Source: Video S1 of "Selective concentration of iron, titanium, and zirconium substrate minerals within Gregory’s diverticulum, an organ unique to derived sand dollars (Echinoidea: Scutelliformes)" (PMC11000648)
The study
Juveniles of many sand dollars hold sand grains from the substrate in Gregory's diverticulum, a blind tube attached to the rectum. The authors compare the minerals in this organ with those in the substrate in several species, and also watch living animals handle grains.

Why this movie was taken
To observe how a living, intact juvenile Echinarachnius parma deals with grains on its oral (lower) surface. It is an oral view, filmed from below through a glass-bottom dish, in a single panel with natural colour and no stain or marker. The oral surface bears tube feet, spines, ambulacral grooves and the peristome (the mouth opening); none is labelled in the frames. Loose sand grains of different colours and darkness are in view. No clock or scale bar is printed, and the frame interval, playback speed and animal size are not stated for this movie. Many frames are repeats (about 291 of 776 are distinct).

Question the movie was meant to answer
What happens to sand grains on the oral surface of a living juvenile, do they move, and if so where and by what structures?

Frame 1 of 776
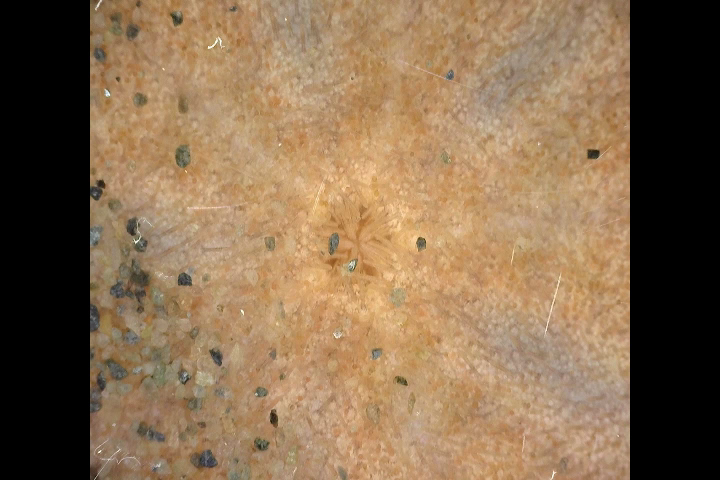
The juvenile sand dollar presses its mouth-bearing surface toward the glass, so we see the working side of a deposit feeder from below. The peristome sits at the centre, screened by longer spines that converge over it, with dark gaps between them. Around it the test carries a dense carpet of short spines and tiny tube feet, too small to separate here. The greyish bands fanning outward probably mark differences in spine cover between sectors of the test.

In other sand dollars, suckered tube feet pick up particles and pass them along food grooves to the mouth, where the jaws of Aristotle's lantern crush some of the material. Juveniles also store swallowed grains in Gregory's diverticulum, often dense, iron-rich ones, possibly as ballast. The movie asks whether grains travel on the living surface, which way, and which appendages carry them.

At the start, the animal has grains unevenly spread: a crowd of dark and pale, translucent grains lies to one side, with scattered ones elsewhere. Two dark grains already lie over the spines at the mouth, and another sits just outside. They could be arriving, being rejected or simply resting on the glass; one frame cannot show transport or selection, and darkness alone does not identify a mineral.

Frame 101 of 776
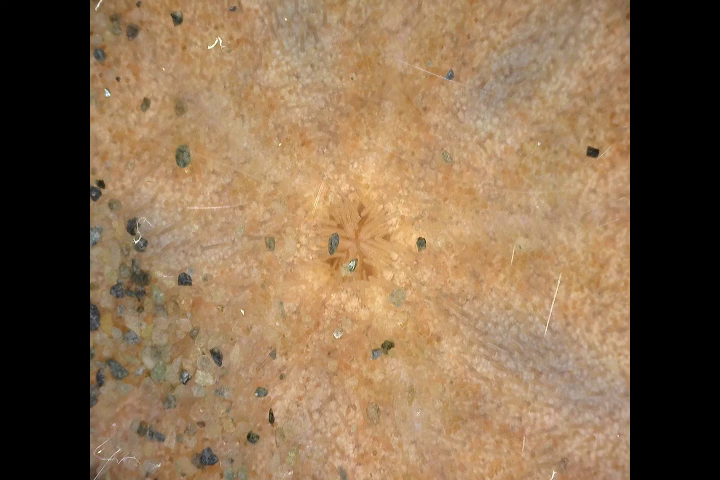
The juvenile is moving individual grains across its oral surface, and one clearly heads toward the mouth in two bursts. A dark grain between the mouth and the test edge swings round while it travels inward by more than its own length, holds almost the same position for a while, then shifts inward again to lie against a stationary grain. Because the peristome and most neighbouring grains stay put, whole-body sliding or a broad water current is unlikely. Local pushing or pulling by tube feet, spines or both fits better, but neither can be seen gripping the grain.

Transport is not uniformly mouthward: another dark grain farther out shifts mainly sideways, one beyond the grain crowd turns edge-on and slips only a short way inward, and several others only turn or edge along. Such jostling probably reflects many small appendages acting briefly without tight coordination.

The spines over the mouth also flex, changing the gaps between them, yet the two grains there do not move. They are therefore probably resting on the glass rather than being handled, and no ingestion is visible.

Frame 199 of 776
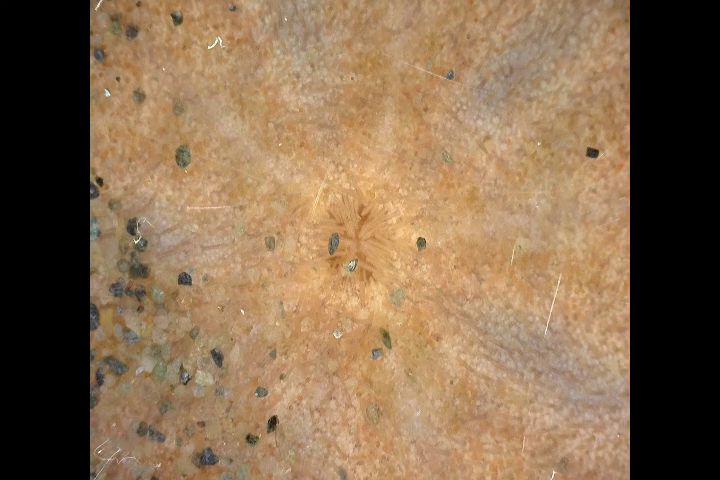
The juvenile mostly turns and tilts the dark grain that had moved inward, but it carries a second grain behind it toward the mouth. The dark grain swings until its long axis points roughly toward the mouth. Partway through, it pales and blurs, then sharpens again while its stationary neighbour stays crisp, so appendages probably lifted or tipped it off the glass into the spine canopy. It gains only a little ground, which makes its earlier mouthward run look less like steady conveyance. A faint, pale, translucent grain on almost the same radius, but farther from the mouth, meanwhile advances by more than its own length in the second half. Appendages in this sector thus move a pale grain as well as a dark one.

Other grains are worked independently. The one beyond the grain crowd gives back its short inward gain, and later another, closer to the test edge, rolls from a narrow to a broad face while edging outward. Different directions and timings again point to local spine or tube-foot action, though no contact is resolved.

The peristomial spines shift and partly cover the gaps between them by the end. The two grains over them still stay put, supporting the idea that they rest on the glass, and nothing visibly enters the mouth.

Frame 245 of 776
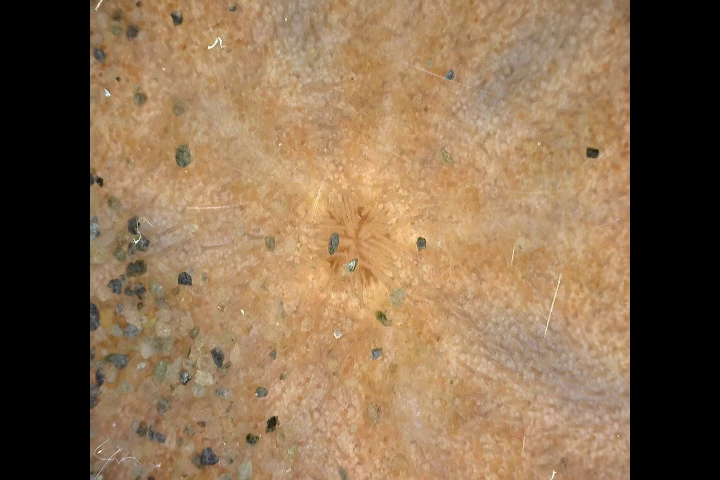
The juvenile resumes moving the tracked dark grain toward its mouth, now in a stop-and-go way. The grain lingers and tilts at first, then advances in short steps during the second half, leaving its stationary neighbour behind and ending closer to the peristome. It looks shorter and broader at the end, so it is being rolled or tipped as it travels. Successive appendages probably hand it on, with pauses between pushes or when a hold is lost. This supports net mouthward transport of this grain, interrupted by turning, although spines and tube feet still cannot be told apart as the carriers.

Handling elsewhere produces less progress: a blocky dark grain on the opposite side rocks, briefly flashing a reflective face, but stays almost in place, and several grains in the crowd shift slightly. The peristomial spines keep flexing and reshape the gaps between them. The two grains over them remain fixed, and none visibly enters the mouth.

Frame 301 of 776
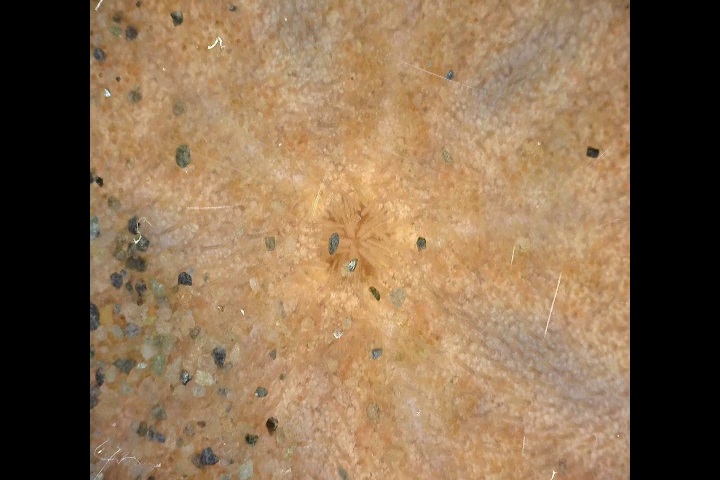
The juvenile now carries the tracked dark grain mouthward more steadily than before. The grain gains a little ground at each step without slipping back, passes its pale, stationary neighbour and ends just outside the peristomial spines. It also turns from a broad profile to a narrow one, with its long axis roughly along its path, so it is being rotated while it is carried. Such even progress probably means that successive appendages take over before the previous ones let go. My earlier doubt about steady conveyance therefore applies to the pauses, not to the whole route. Tube feet would suit such a relay, but spines could also push it.

Elsewhere, appendages shift and turn grains in the crowd in mixed directions, and one dark grain there edges away from the mouth. The animal is thus not gathering every grain inward. The peristomial spines keep flexing, but the two grains over them stay fixed and nothing visibly enters the mouth.

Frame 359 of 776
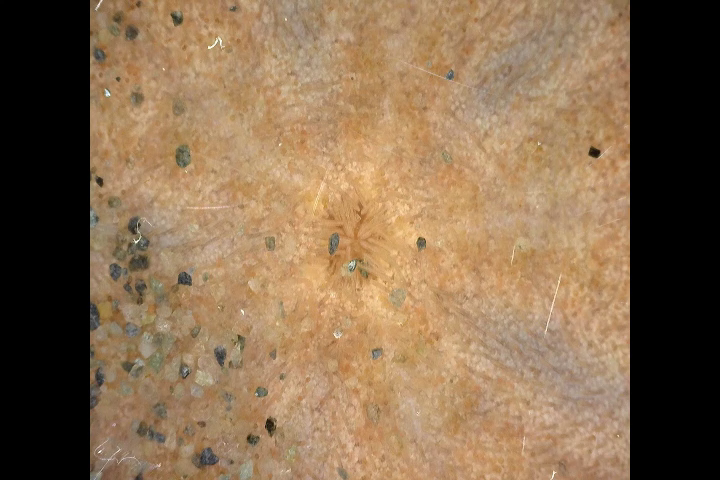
The juvenile delivers the tracked dark grain into the spines around its mouth and draws it off the glass. The grain first rolls from a long to a compact profile at the edge of the peristome, then moves quickly inward beside the fixed, shiny grain. There it blurs and pales until only a small part shows between the spines. Peristomial spines now lie between it and the glass, so they probably parted and closed over it, perhaps with help from buccal tube feet. This completes a mouthward route across the oral surface, but the mouth itself is hidden: the grain may be going in, or just be held among the spines.

The reverse happens in the grain crowd, where a pale grain with dark edges appears beside a dark one and grows clearer and larger in view. Appendages probably pushed it out of the spine canopy onto the glass, so grains can travel hidden among the spines as well as below them.

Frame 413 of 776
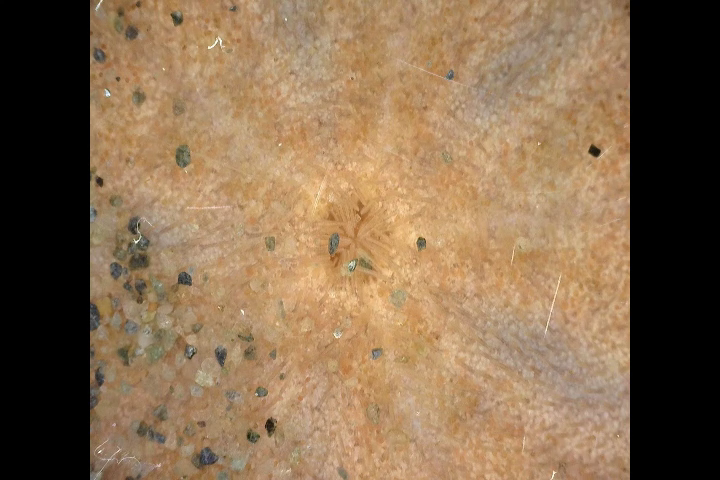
The juvenile is holding and turning the delivered grain among the spines at its mouth, without visibly swallowing it. More of the grain soon comes into view beside the fixed, shiny one, first as a broad, pale wedge and later as a darker, narrower shape slightly farther inward. Peristomial spines flex around it, and a gap widens near the other fixed grain. The spines probably reposition the grain, perhaps with hidden buccal tube feet, so arrival at the mouth does not lead to immediate ingestion. Whether this is manipulation before swallowing, testing or a failed attempt remains open.

In the crowd, the pale grain that had emerged fades early and its dark companion turns sideways, so its appearance at the glass was only temporary. Nearby, a dark grain with a shiny face barely moves at first, then advances obliquely mouthward in the later part. Appendages there thus move one grain inward while turning or withdrawing its neighbours, which fits local handling rather than a shared current.

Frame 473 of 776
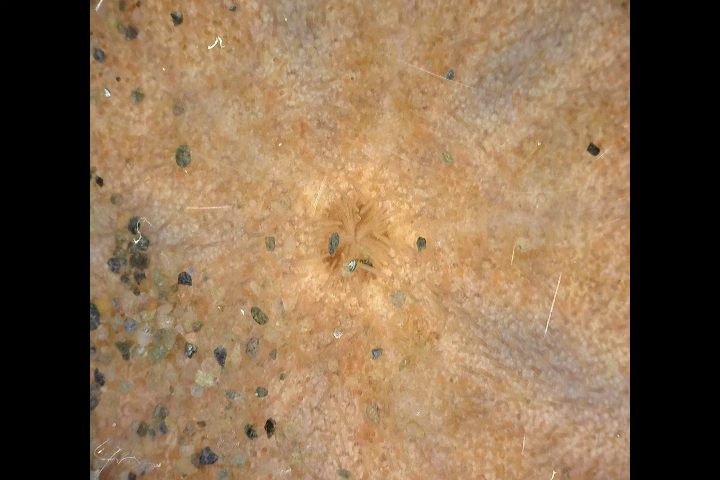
The juvenile hides a grain in its spine canopy and brings it back out closer to the mouth. At the inner edge of the crowd, the dark grain last seen turned sideways shrinks to faint specks, then reappears abruptly as a broad, sharp oval a short way obliquely mouthward. It is probably the same grain, lifted, rolled and pressed back onto the glass, though it was not continuously visible. It then stays still, so this was a brief push after a long period of handling in place. Its pale companion becomes sharp again almost where it faded, which suggests spines or tube feet can raise and lower a grain without carrying it.

At the mouth, the peristomial spines close several gaps and cover more of the delivered grain, leaving a narrow dark part beside the fixed, shiny one. The animal thus still holds it there, and swallowing is not shown. Many other grains stay put; a few in the dark cluster shift slightly.

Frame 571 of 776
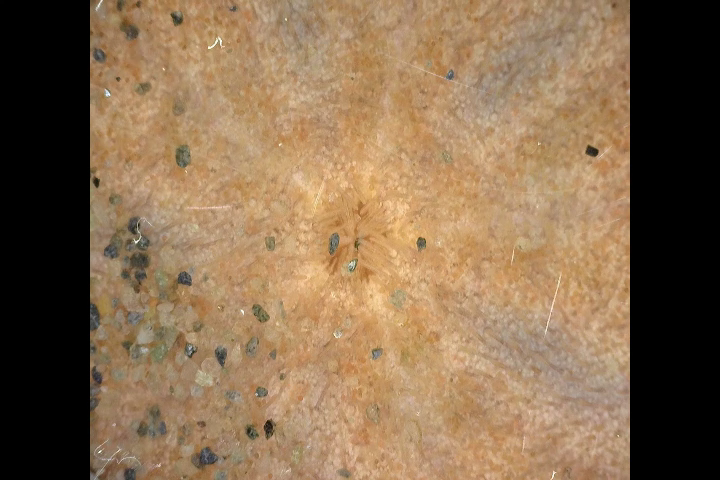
The juvenile moves the delivered grain from the edge of its peristome to the centre, where the spines converge over the mouth. The grain first stays beside the fixed, shiny one, then leaves that spot quite abruptly. A small dark piece, probably the same grain seen edge-on or mostly covered, then shows between the spine tips at the centre and stays there to the end. The peristomial spines rearrange around it, opening gaps where it had been held. They probably pushed it inward, perhaps with buccal tube feet pulling from above. The long holding period was thus a pause before further inward transport rather than rejection, although entry into the mouth is still unseen.

Both fixed grains stay put as this one passes, again suggesting that they rest on the glass. Elsewhere handling is weak: a dark grain in the crowd gradually sinks from view among its neighbours, the blocky grain on the opposite side rocks, and most others barely move.

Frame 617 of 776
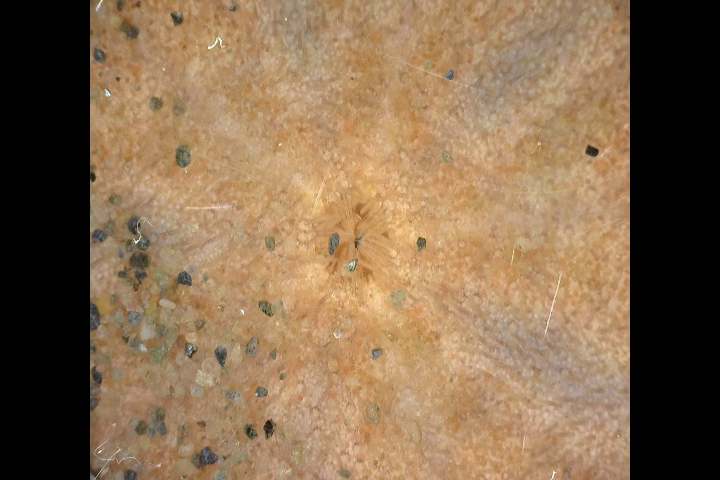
The juvenile keeps the delivered grain among the spines over its mouth and moves grains farther out, including the pale, translucent one that lies on the route the dark grain had taken. That pale grain, until now turning close to the same place, advances mouthward by more than its own length, rolling on the way so that a bright facet turns. It follows almost the same radius as the delivered grain did, so this sector can probably carry grains inward repeatedly; an ambulacral food groove is one possible reason. The small dark piece at the centre changes shape a little but goes no deeper as the peristomial spines flex around it, so it is still being held or turned there and swallowing remains unseen.

Beyond the grain crowd, the dark grain that had earlier slipped inward and back makes a short, fairly quick move obliquely mouthward, then stops near a faint neighbour. Appendages probably rolled it once and then lost or released their hold. At the crowd's inner edge, the oval grain that had resurfaced turns to a narrower profile and edges toward the mouth, so its handling has resumed.

A grain beside the dark cluster instead drifts toward the test edge while its clustered neighbours barely move. Neighbouring patches of spines or tube feet thus push in opposite directions, and being dark does not ensure mouthward transport.

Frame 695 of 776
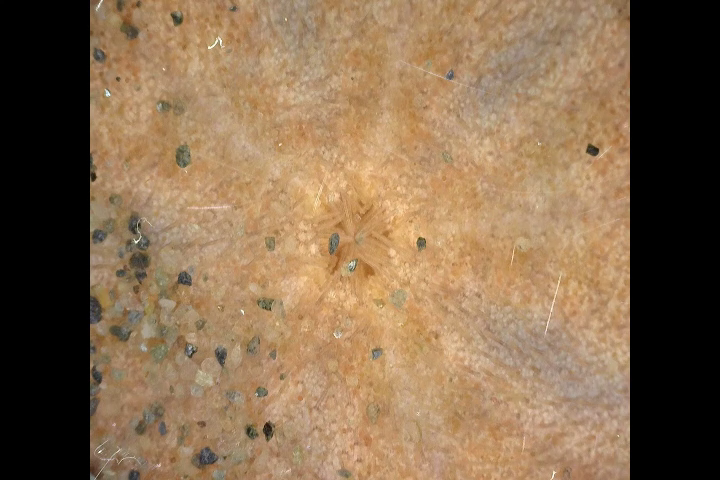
The juvenile draws the delivered grain away from the glass at the centre of its mouth while a second, pale grain approaches. The dark piece is clear at first, then shrinks and pales over the second half until only a faint trace remains where the spine tips converge. Peristomial spines rearrange at the same time, opening a larger gap beside the fixed, shiny grain. The gradual fading fits the grain being lifted deeper toward the mouth, probably by spines and hidden tube feet, and is the best hint of ingestion so far. Spines closing over it or the grain tilting edge-on could look the same, and the jaws stay hidden.

The pale, translucent grain covers more than two of its own lengths, turning repeatedly, and ends just outside the peristomial spines. It passes close to where the dark grain had passed, so appendages in this sector have now conveyed two grains inward, and darkness is no condition for transport.

In the crowd, appendages mostly turn grains in place: the mottled one at the inner edge swings one way, then back, with little progress. Farther out, a dark grain emerges among pale ones, edges away from the mouth and shows a broad face. Beyond the crowd, the grain that had stopped near a faint neighbour moves closer to it, so its transport was only paused.

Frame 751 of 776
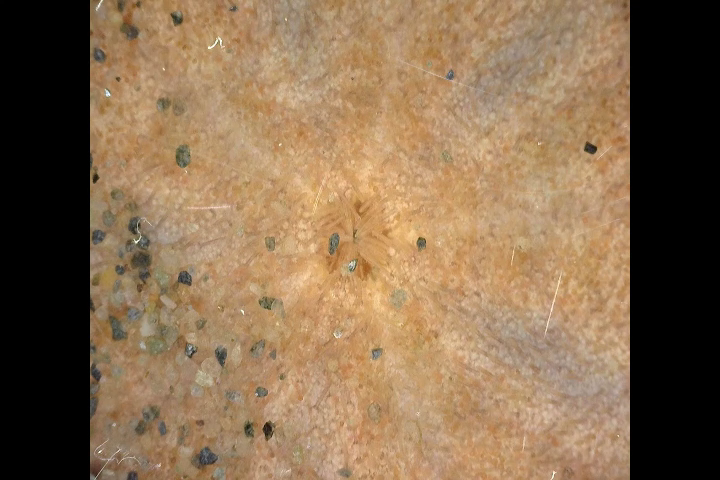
The juvenile delivers the pale, translucent grain to the edge of its mouth region and also brings a grain back into view at the centre. The pale grain hesitates just outside the peristomial spines, turns until its long axis points roughly toward the mouth, then slips in among them beside the fixed, shiny grain and fades. It enters close to where the first, dark grain did, so this route has brought two grains to the peristome.

At the centre, the trace where the spine tips converge stays faint at first, then darkens in the later part into a narrow sliver as the peristomial spines shift around it. The pale grain is still visible outside when the sliver appears, so the sliver is probably the first grain, lowered or turned between spines and perhaps hidden tube feet. Its last fading was therefore probably not a completed swallow, and prolonged handling at the mouth fits better.

Farther out, appendages mainly rotate grains. In the crowd, a broad dark grain turns upright almost in place, while a large one beside the edge of view gradually disappears, either pushed outward or raised into the canopy. The mottled grain at the inner edge tilts and edges mouthward, and the one beside the faint neighbour swings without much progress. Local handling thus continues even where net transport stalls.

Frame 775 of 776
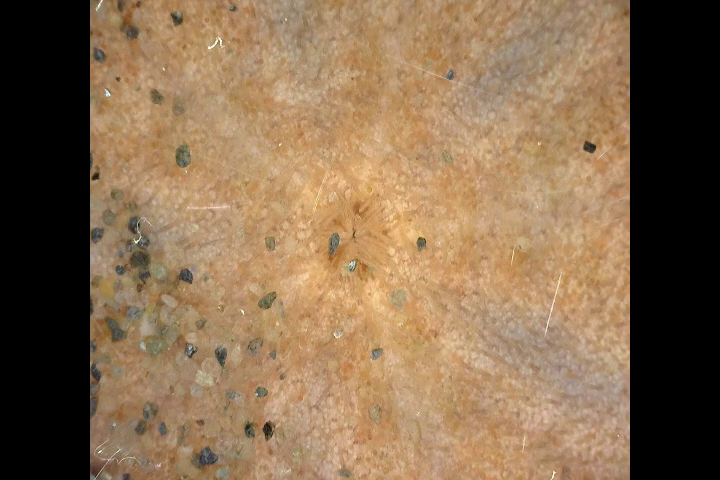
The juvenile still holds the dark sliver between the spine tips at the centre of its mouth as the movie ends. Peristomial spines shift over the surrounding gaps and narrow several of them, but the sliver goes no deeper, which fits continued holding rather than swallowing. The pale grain that entered the peristomial spines is almost hidden, with only faint traces beside the gap where it went in, so it too is probably being held there. The two fixed grains have not moved.

Beyond the crowd, appendages now push the grain beside the faint neighbour gradually away from the mouth, turning it upright while the neighbour stays put. Its earlier mouthward gain is thus partly undone, probably because local spines or tube feet push in changing directions. The mottled grain at the crowd's inner edge instead tilts, then swings late until one end points obliquely mouthward, with little progress.

Overall, the animal carried two grains, one dark and one pale, to the peristome along almost the same radius, while others moved outward or turned in place. Ingestion, mineral selection and the exact carriers remain unresolved.

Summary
A sand dollar handles particles with many small appendages: spines form a canopy over the test, and in other clypeasteroids oral spines and tube feet pass particles toward the mouth (PMC13564506). Here the juvenile moved two grains to its peristome, one dark and one pale and translucent, along almost the same radius. The dark grain moved inward in two bursts by frame 101, tilted with little gain to frame 199, advanced in steps to frame 245 and more steadily to frame 301. By frame 359 it had entered the spines around the peristome. The animal held and turned it there until about frame 510, then moved it to the centre, over the mouth, by about frame 541. A dark piece, probably this grain, faded by frame 695, returned by frame 751 and remained as a sliver at frame 775. The pale grain moved inward from about frame 150 to 300, turned with little net gain until about frame 560, then advanced and entered the peristomial spines by about frame 741. Meanwhile, appendages rotated, hid, exposed or pushed other grains in mixed directions. Several grains, including two below the peristome, never moved and probably rested on the glass. No clock is shown, so times are frame numbers.

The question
Partly answered. Grains on the living oral surface do move, and the juvenile can bring them to its mouth region: frames 1, 245, 301 and 359 show the dark grain's approach, frames 413 to 617 show it held and moved to the centre, and frames 571 to 745 show the pale grain follow. Some grains travel while others do not, and outward moves (frames 199, 617 and 775) show that transport is not always mouthward. Because both a dark and a pale grain were delivered, this movie gives no sign that darkness decides. Peristomial spines visibly flex around the delivered grain, so they probably help handle it; closer views of the same species show spines lying over grains at the mouth. Elsewhere, spines and tube feet cannot be separated as carriers. Swallowing, mineral preference and passage to Gregory's diverticulum are not shown.

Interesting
1. The mouth region holds the dark grain longer (frames 359 to 775) than its whole journey took. Spines and tube feet may test or orient grains before the jaws accept them. Alternatively the animal may clean food off them: juvenile sea biscuits, *Clypeaster*, hold small particles while the lantern rubs their surface (PMC2842294). The hold is clear for one grain; its purpose is a guess. Offering grains of matched size but different mineral or organic coating, and scoring holding time and acceptance, would test this.

2. Grains can vanish and resurface, one of them nearer the mouth (frames 413 to 473) and one at the mouth itself (frames 695 to 751). The spine canopy may be a hidden transport layer, so views at the glass would underestimate traffic, and a disappearance at the mouth is not proof of swallowing. I am moderately sure, because identity was not continuous. Individually marked grains followed by micro-CT or from two angles could confirm it.

3. Two grains were delivered along almost the same radius, while grains in and near the crowd moved in opposite directions (frame 617) or lost earlier gains (frame 775). A food groove may make one sector a directed lane, with local, less coordinated pushes elsewhere. I am sure of the shared route and the mixed motion, but not of the groove or the control. Mapping grain tracks onto the ambulacra of the same animal, with local nerve block and high-magnification tracking of spines and tube feet, would test it.

